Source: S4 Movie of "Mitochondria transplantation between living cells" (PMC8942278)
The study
The authors use FluidFM, an atomic force microscope with a hollow cantilever connected to a pressure controller, to enter single cultured cells and apply suction or injection to organelles.

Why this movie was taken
It is part of the basic description of the mitochondria extraction procedure. A live human osteosarcoma U2OS cell expresses su9-BFP, which labels the mitochondrial matrix (shown in white). The probe is inserted into the cytoplasm and negative pressure is applied; the methods give -20 to -100 mbar for such experiments, at 37 °C. The related figure legend gives an aperture of 1 µm². The probe itself is not labelled; the magenta arrowhead marks the extraction site. Left: cell-wide view, scale bar 10 µm. Right: enlarged view of the extraction site, scale bar 5 µm. Spinning disk confocal, 230 frames. The printed clock runs from 00:00:00 to 01:12:51 "min", most likely minutes:seconds:hundredths (about 73 s, roughly 0.3 s per frame), but the format is not explained. When suction starts and stops is not stated.

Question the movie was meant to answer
What happens to the mitochondria, near the probe and elsewhere in the cell, during the procedure?

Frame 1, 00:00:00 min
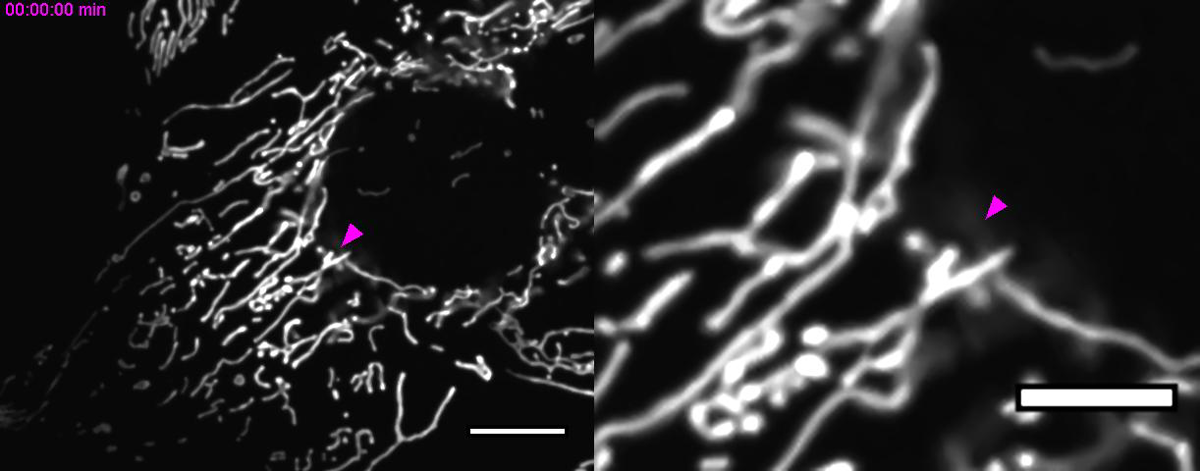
This U2OS cell keeps its mitochondria as a dynamic network of double-membraned tubules that make ATP and buffer calcium. In mammalian cells, motors carry them along microtubules, fusion proteins (mitofusins, OPA1) join them, and DRP1 constricts and divides them. The su9 presequence sends BFP into the matrix, so the signal shows matrix shape and continuity, but not membrane potential or the outer membrane. The experiment asks how this network responds when a hollow probe pulls on one small part of it: whether tubules stretch, enter the aperture, break or change shape, and whether mitochondria beyond the site react.

At the start, the network is largely tubular. Long mitochondria wrap the unlabelled nucleus and extend outward in roughly parallel arrays, probably following microtubules, while shorter pieces and a few rings lie farther out. The few faint threads across the nuclear area probably lie above or below the nucleus. The extraction site is at the nuclear edge, where a branched cluster meets or overlaps a tubule running along the nucleus. Rounded, bulbous mitochondria already sit nearby among smooth tubules, so later beading must be judged against this baseline. They could be normal variation or an early response to probe entry; the unlabelled probe leaves its position and the pressure unknown.

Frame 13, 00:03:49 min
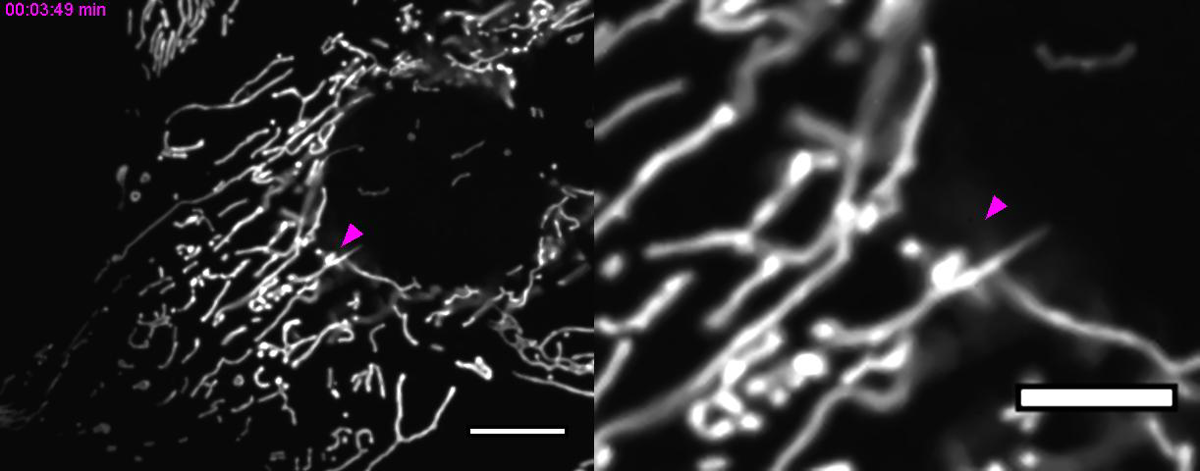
The branched mitochondrion at the nuclear edge is being drawn out from one end into a thin tubule. This end lengthens steadily by about 1.2 µm into a straight, fading spike, roughly 0.3 µm/s if the clock reads as seconds. The short branches behind it fold into a compact knot, and the trailing tubule straightens. Its far bulbous end shifts toward the site by only about 0.3 µm, so the organelle is probably stretching more than sliding, as a fluid membrane tube held back by cytoskeletal tethers or drag would. The spike's dimness fits less matrix per unit length, though tilting out of focus would look similar.

What pulls the spike is uncertain. It passes nearly 2 µm from the marked site and runs on past it over the nuclear area, while mitochondria around the site show no drift toward it. In other mammalian cells, the kinesin KIF5B extends such thin tubules along microtubules (PMC7478960), so motor-driven tubulation fits at least as well as suction. The tubule along the nucleus hardly moves, which favours overlap over a firm connection. Mitochondria elsewhere keep their shapes. No break or new bead chain is visible yet.

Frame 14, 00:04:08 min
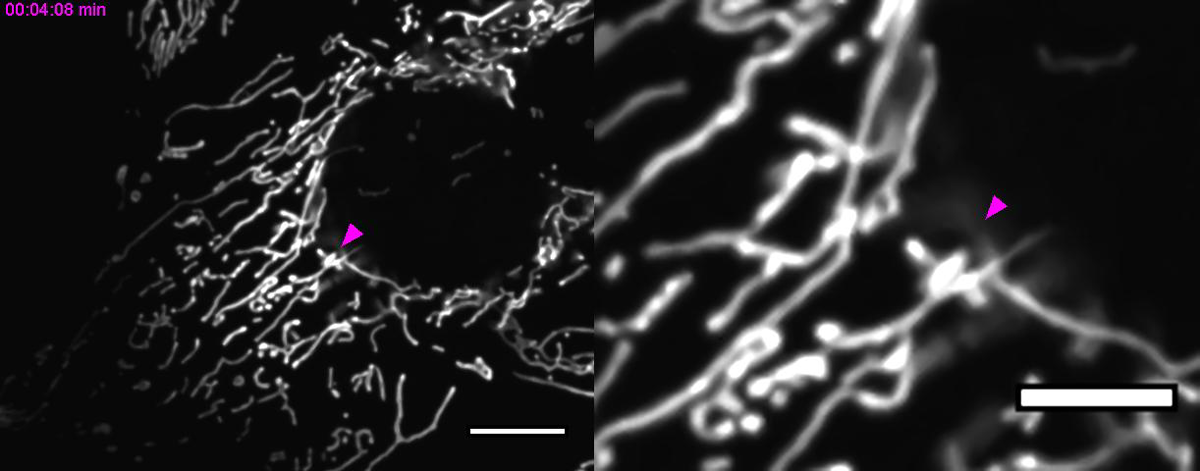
The mitochondrion's spike keeps lengthening through an abrupt change of plane. Its tip gains about 0.2 µm over this roughly 0.6 s, as expected at its previous 0.3 µm/s, while its trailing tubule barely moves. Nothing here suggests that the pull has met new resistance.

The brightening elsewhere is probably a change in height, not a mitochondrial response. Blurred tubules along the nuclear edge and below the site sharpen together with little sideways movement, too fast and too coordinated for fusion or transport. Mitochondria more than 15 µm away change as strongly as those at the site, so the focus moved or the whole cell shifted vertically, perhaps on contact with the probe. The bead beside the knot now appears as a short rod pointing into it, so it may be a branch of the same organelle.

The same shift could dim the spike and blunt its bright base. That weakens the earlier suggestion that dimness shows less matrix per unit length. No clear break or new bead chain appears.

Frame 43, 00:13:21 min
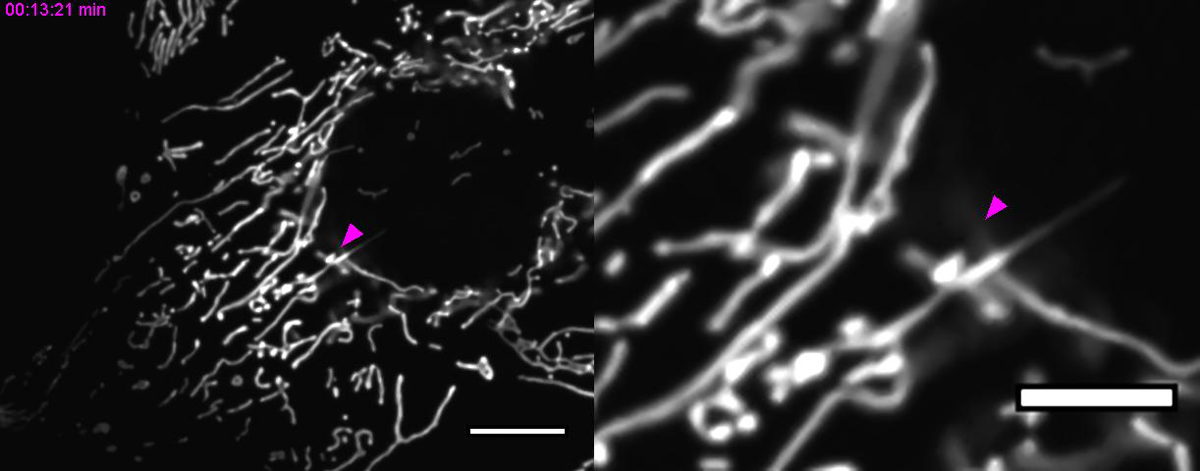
The mitochondrion at the nuclear edge goes on being drawn out at a nearly constant rate. Its spike gains about 2.4 µm in 9 s (about 0.25 µm/s if the clock reads as seconds), straight and dim over the nuclear area. The bright knot holds its place while its front is drawn into a wedge along the pull. The trailing tubule narrows beside the knot, and the bead at its far end moves only about 0.8 µm inward, at a steady pace. Stretching therefore still exceeds sliding, as expected if the knot is held by tethers or drag. Thinning now better explains the dim spike, though tilt remains possible. Such even, straight growth suits a motor walking along a microtubule, but a constant suction is not excluded.

Near the trailing end, some short mitochondria become rounder and more beaded. This could be early strain-related remodelling, but an abrupt focus change, which also blurs the knot's side branches, leaves that unproven. The tubule along the nucleus hardly moves, mitochondria around the site do not drift toward it, and the stretched mitochondrion shows no clear break.

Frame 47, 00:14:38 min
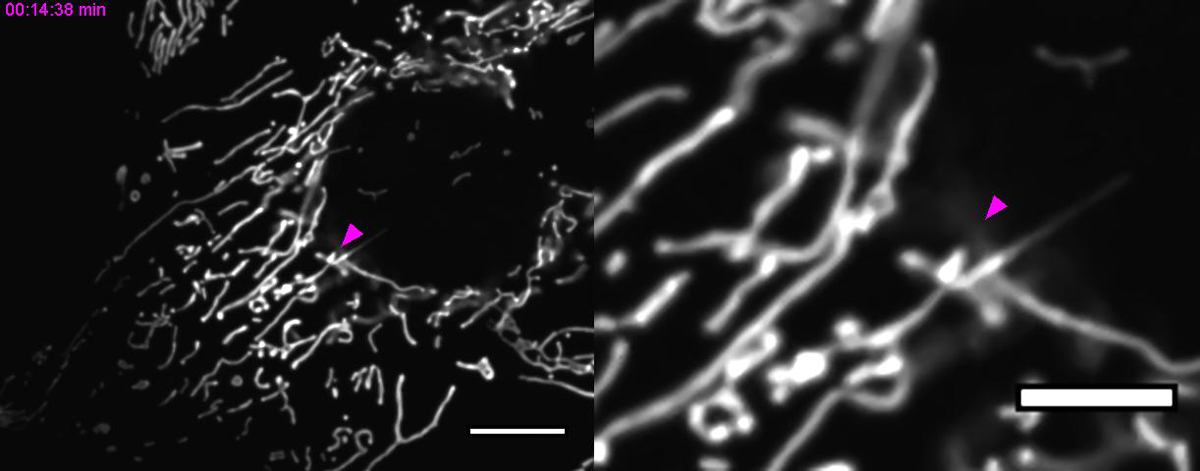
The drawn-out mitochondrion keeps extending without a real pause. Its spike, still continuous with the knot, adds about 0.25 µm over some 1.3 s, or about 0.2 µm/s if the clock reads as seconds, only slightly slower than before. One steady puller, whether a motor or a constant suction, explains this better than repeated sticking and yielding.

The knot is still changing shape. Its two bright lobes slim gradually into a sharper V, and the rear lobe shifts only about 0.1 µm along the pull. Matrix may be draining slowly into the spike, but the side branch behind the knot brightens and sharpens at the same time, so a slight tilt or lift could contribute.

The trailing tubule neither slides visibly nor pinches off. The small bead beside it drifts about 0.2 µm away from the site, so it is no longer being drawn along. Mitochondria farther away keep their shapes, and the beading near the trailing end does not clearly progress.

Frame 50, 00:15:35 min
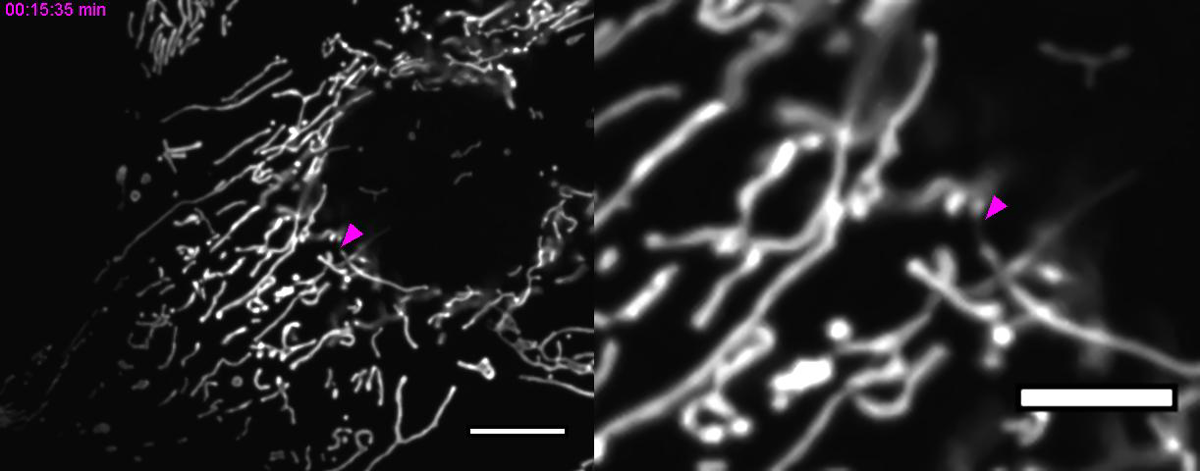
The mitochondrion's link to its spike appears to be giving way as something disturbs the cytoplasm around the site. Within about 1 s, if the clock reads as seconds, the knot's bright front lobe dims and parts from the rear lobe, yet the faint spike's tip still advances about 0.2 µm. The remaining branch point shifts roughly 0.4 µm away from the pull and opens into distinct arms, while the trailing tubule, still attached, becomes kinked. This fits a partial release of tension, but a very thin or out-of-focus bridge could persist, so breakage is not proven.

At the same time, a wavy, beaded mitochondrion sharpens beside the arrowhead, and a thin strand appears between the arrowhead and the tubule along the nucleus. Both probably rose or sank into the imaged plane. Neighbouring tubules shift slightly away from the site. The change is strongest within 3 µm, weak by about 10–15 µm and absent beyond, so it is a local push, probably by the probe moving or entering, rather than a focus change. The beads arrive already formed, so they do not show new fission.

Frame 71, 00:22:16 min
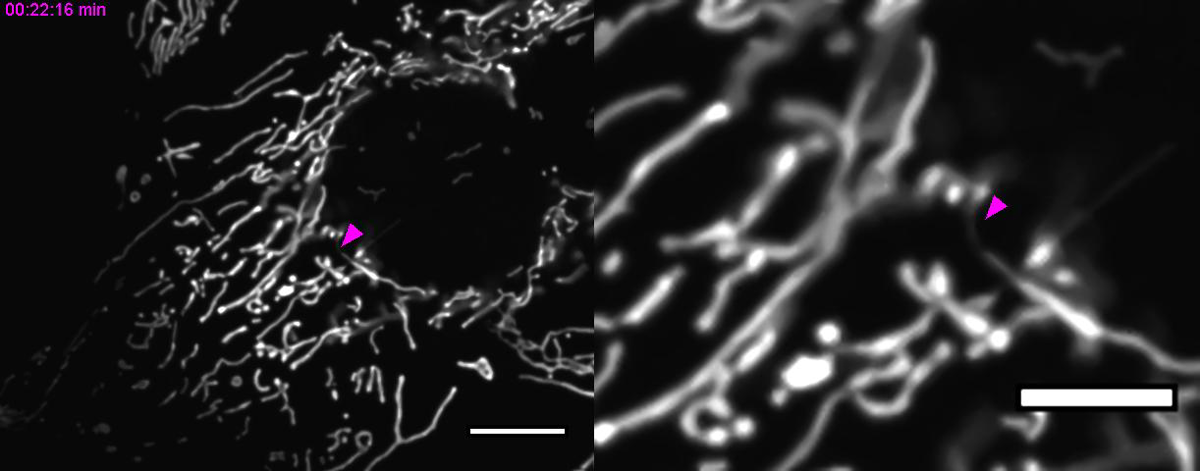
The drawn-out mitochondrial end is now probably a separate fragment that goes on elongating. The faint bridge to the parent branch point shortens to a tapered stub, leaving a dark gap, and the parent opens into relaxed arms. The spike's tip advances about 1.4 µm at an even 0.2 µm/s or so, while its base, now a bright bulb at the nuclear edge, settles some 0.5 µm along early on and then moves only about 0.3 µm more. The fragment is therefore still stretching more than sliding. Losing the parent hardly changes the tip's speed, so the parent's tether was not what limited it. A very thin bridge without visible matrix remains possible.

The wavy mitochondrion at the arrowhead resolves into three beads, and the strand joining it to the nuclear-edge tubule stays thin and curved. Membrane tension is known to pearl such tubules, so this may be early pearling. However, the neighbouring junction blurs late, so part of the network is also leaving the imaged plane. Neighbouring mitochondria do not yet converge on the site, and distant ones keep their shapes.

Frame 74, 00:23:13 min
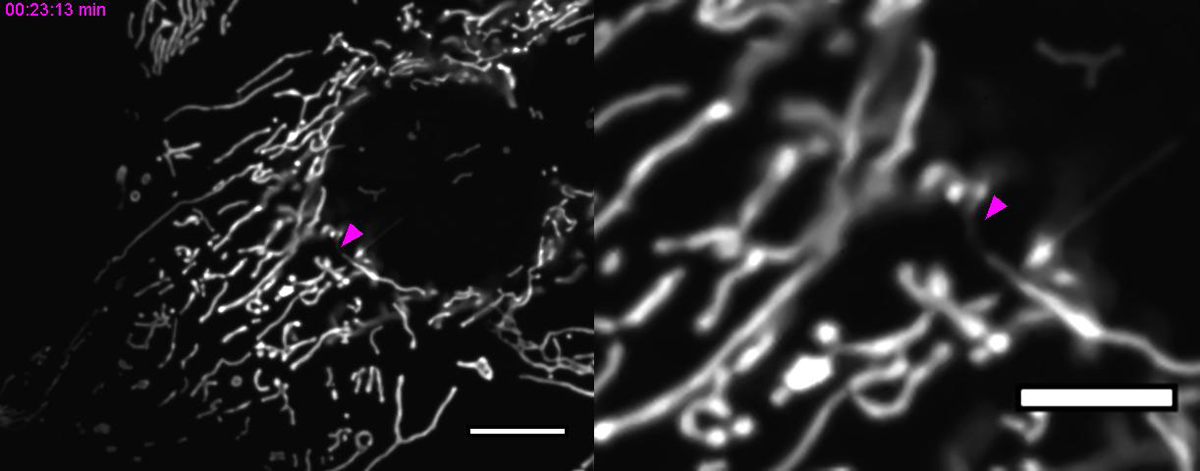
The detached fragment changes little over this second. Its tip gains perhaps 0.1 µm, close to the limit of what so faint a tubule shows, while the bright bulb at the nuclear edge stays put and remains joined to the spike. So short a slowing need not mean new resistance. The parent's tapered stub and relaxed arms neither spring back further nor reconnect.

The junction beside the bead row goes on blurring gradually, so that part of the network is probably still moving out of the imaged plane. The strand beneath the arrowhead also fades, through thinning or the same tilt. The three beads neither multiply nor separate, so pearling does not progress here.

The clock's last field rolls over at 60, so it cannot be hundredths. It could be sixtieths of a second (about 0.32 s per frame) or whole seconds (19 s per frame). Distant mitochondria barely move, although they normally wiggle within a minute at 37 °C, which favours the faster reading and the rates given earlier.

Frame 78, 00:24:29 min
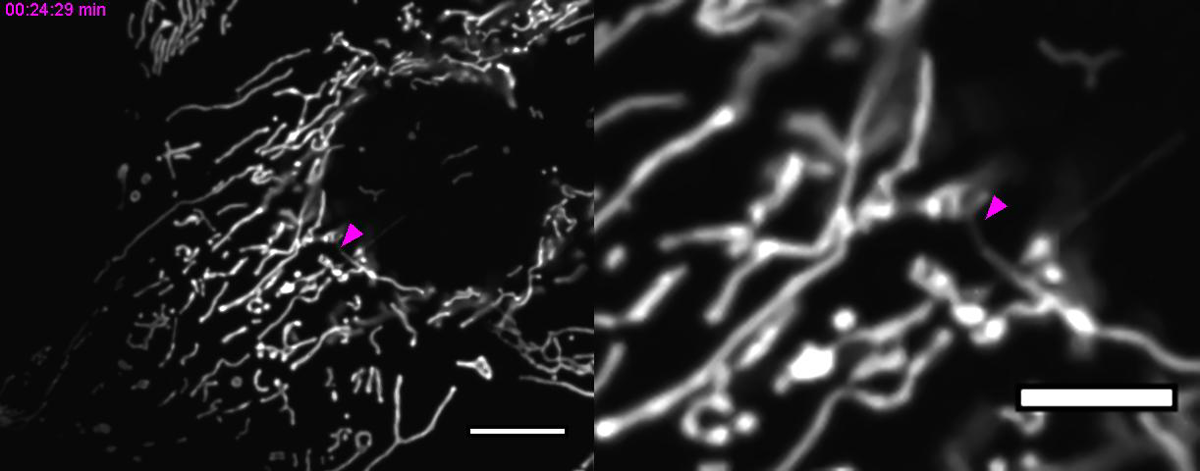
The mitochondria around the extraction site are probably being displaced vertically and then springing back, still largely intact. The junction beside the bead row and the parent's arms blur over about 0.6 s, begin to recover, then sharpen abruptly in the last 0.3 s, while distant mitochondria stay sharp. A local push or lift by the probe, or a change in suction, fits better than a whole-field focus drift. The junction returns as continuous tubules, so it was not sucked away. The strand beneath the arrowhead also reappears, so its earlier fading was probably tilt rather than thinning.

The recovered plane reveals bulging segments between the junction and the bead row, and a link from the parent's beads to the nuclear-edge tubule. Their sudden appearance favours a change of depth over new pearling or fusion.

The freed fragment's spike gains only about 0.3 µm at most. Its bulb dims as a neighbouring spot brightens, probably through the same tilt, although matrix draining into the spike is possible.

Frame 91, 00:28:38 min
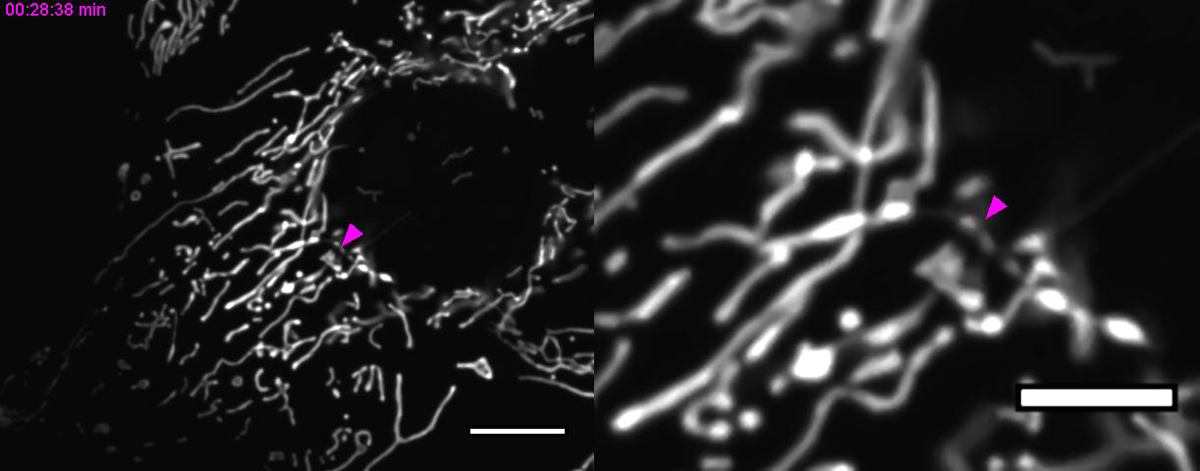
The pull on the network now becomes visible: for the first time, mitochondria on several sides of the site drift toward the arrowhead together, at roughly 0.05–0.15 µm/s within 5 µm if the clock reads as seconds. Tension also reshapes them. The segmented tubule leading to the arrowhead straightens at its bend and gathers matrix into a bright swelling. Its link to the bulb nearest the arrowhead thins to a barely visible thread, while that bulb shifts to the arrowhead, shrinks and draws out into a strand. Unlike the earlier jump in focus, this is progressive and largely in-plane, so it probably is pearling: tension makes a membrane tube unstable, giving swellings joined by thin necks.

The tubule along the nucleus loses its far extension, then its end draws back toward the site by about 2 µm in some 3 s and rounds into a bulb, leaving a gap. Recoil after separation fits, but matrix absence does not prove membrane fission or DRP1 action. This retraction weakens the earlier suggestion that the tubule merely overlaps the branched mitochondrion; it is probably mechanically coupled.

The first fragment's spike still extends, away from this converging flow, by about 1 µm. Distant mitochondria keep their shapes.

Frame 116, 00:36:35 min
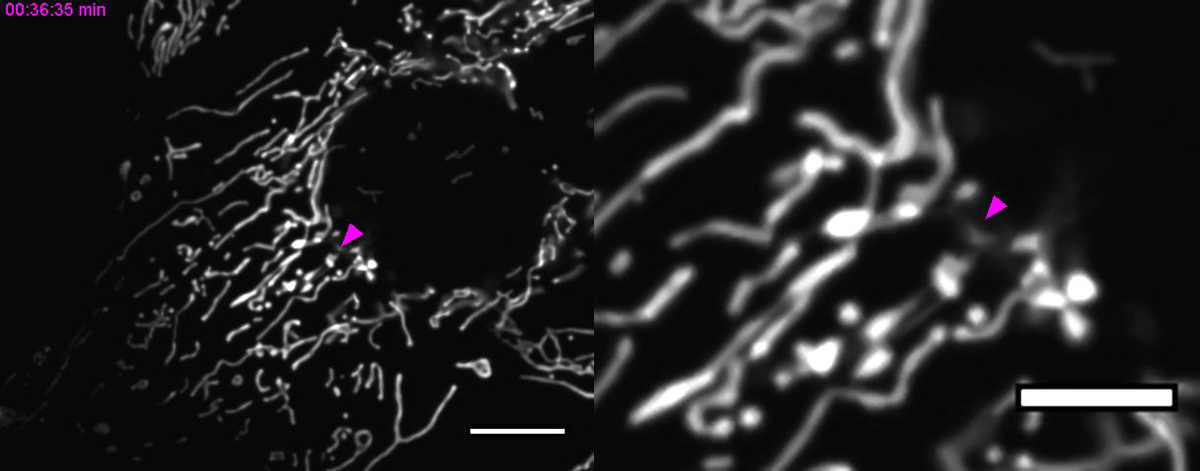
The pearled mitochondria are now separating into compact pieces. Matrix gathers further into the swelling on the segmented tubule, whose thin thread toward the arrowhead disappears while gaps open to neighbouring segments. The branched junction contracts from a triangle into a blob, and a bead parts from the nuclear-edge tubule. Narrow necks may have severed, but matrix-free membrane bridges would be invisible, and DRP1 involvement is untested.

The nuclear-edge tubule's terminal bulb moves another 2 µm or so toward the site, mostly in the later half, and rounds beside a swollen side stub. This speeding up weakens the earlier explanation of simple recoil, which should slow; a continuing pull or a second release fits better.

The first fragment's spike stops extending and withdraws. Its tip runs back toward its base by about 4 µm over some 6 s, at up to 0.9 µm/s, while the base neither moves nor clearly swells. A tip that comes back was not passing into a probe beyond it. Release by a motor fits, since dynamic tubules in other cells both extend and retract (PMC7478960), though the converging pull could also be reeling it in. Distant mitochondria keep their shapes.

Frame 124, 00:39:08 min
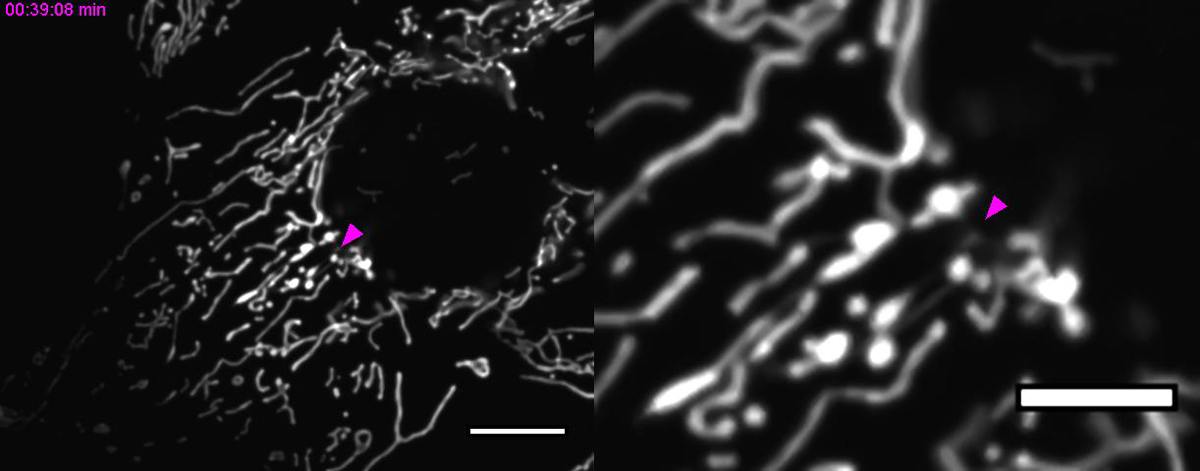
The pull is now breaking the looped mitochondrion beside the arrowhead into compact pieces. Its curved arm straightens toward the site and thins while matrix gathers at its corner. Within about 2 s, if the clock reads as seconds, the arm disappears, leaving a stub at the nuclear-edge bend and a round bulb with a tip pointing away from the loop. The bulb's link to the large swelling also fades. Such rapid thinning fits tension-driven pearling better than a complete DRP1 cycle, which usually takes tens of seconds in other work, though hidden membrane bridges could remain.

Surrounding pieces converge: the swelling moves about 0.8 µm toward the site, a bead below it about 1 µm, and the neighbouring tubule folds into a hook, mostly late. The swelling now touches a rounded tubule, but fusion is unproven. The earlier terminal bulb also continues inward, supporting a continuing pull. A faint thread behind the central bulb persists, so some beads remain connected. Distant mitochondria are unchanged.

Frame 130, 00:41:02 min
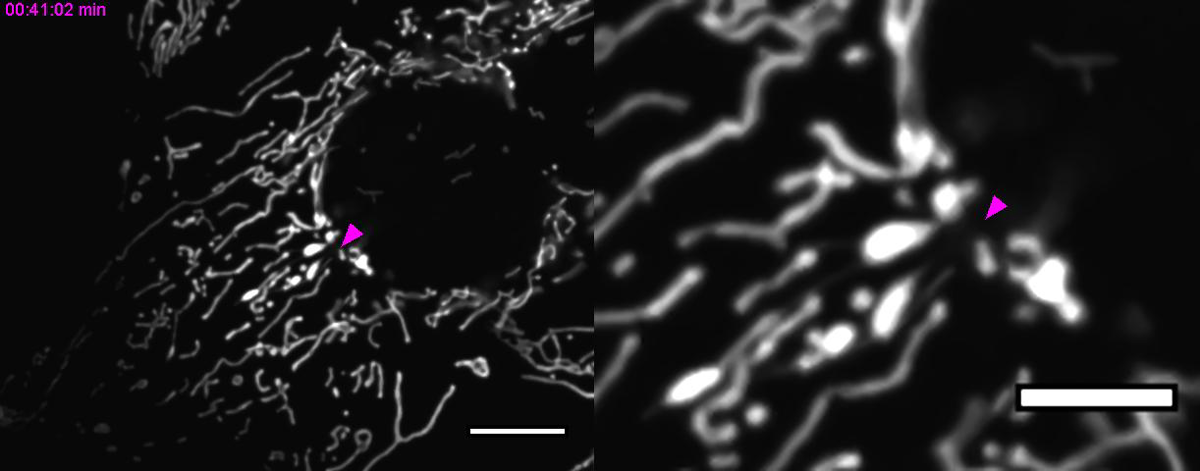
Tension is now making some mitochondria gather into compact bodies while thin links fail. The large swelling takes up its rounded trailing partner: their shared outline smooths into a teardrop, then an oval, as its rear draws about 1.3 µm toward the site. Two beads below also join into one spindle pointing along the faint thread toward the site, mostly within one 0.3 s step. That is probably too quick for new mitofusin/OPA1 fusion, so matrix likely flowed through existing necks. This weakens the earlier suggestion that these pieces had separated.

Meanwhile, the strand from the nuclear-edge bend to the swelling thins and breaks up, leaving an isolated bead, as a pearling tube would. The nuclear-edge tubule ends up with a lobed tip and uneven shaft; pearling may be spreading there, but the abrupt final change could include tilt.

The V-shaped piece beyond the arrowhead straightens and vanishes early, perhaps pulled into the neighbouring cluster or probe; uptake remains unproven. Distant mitochondria are unchanged.

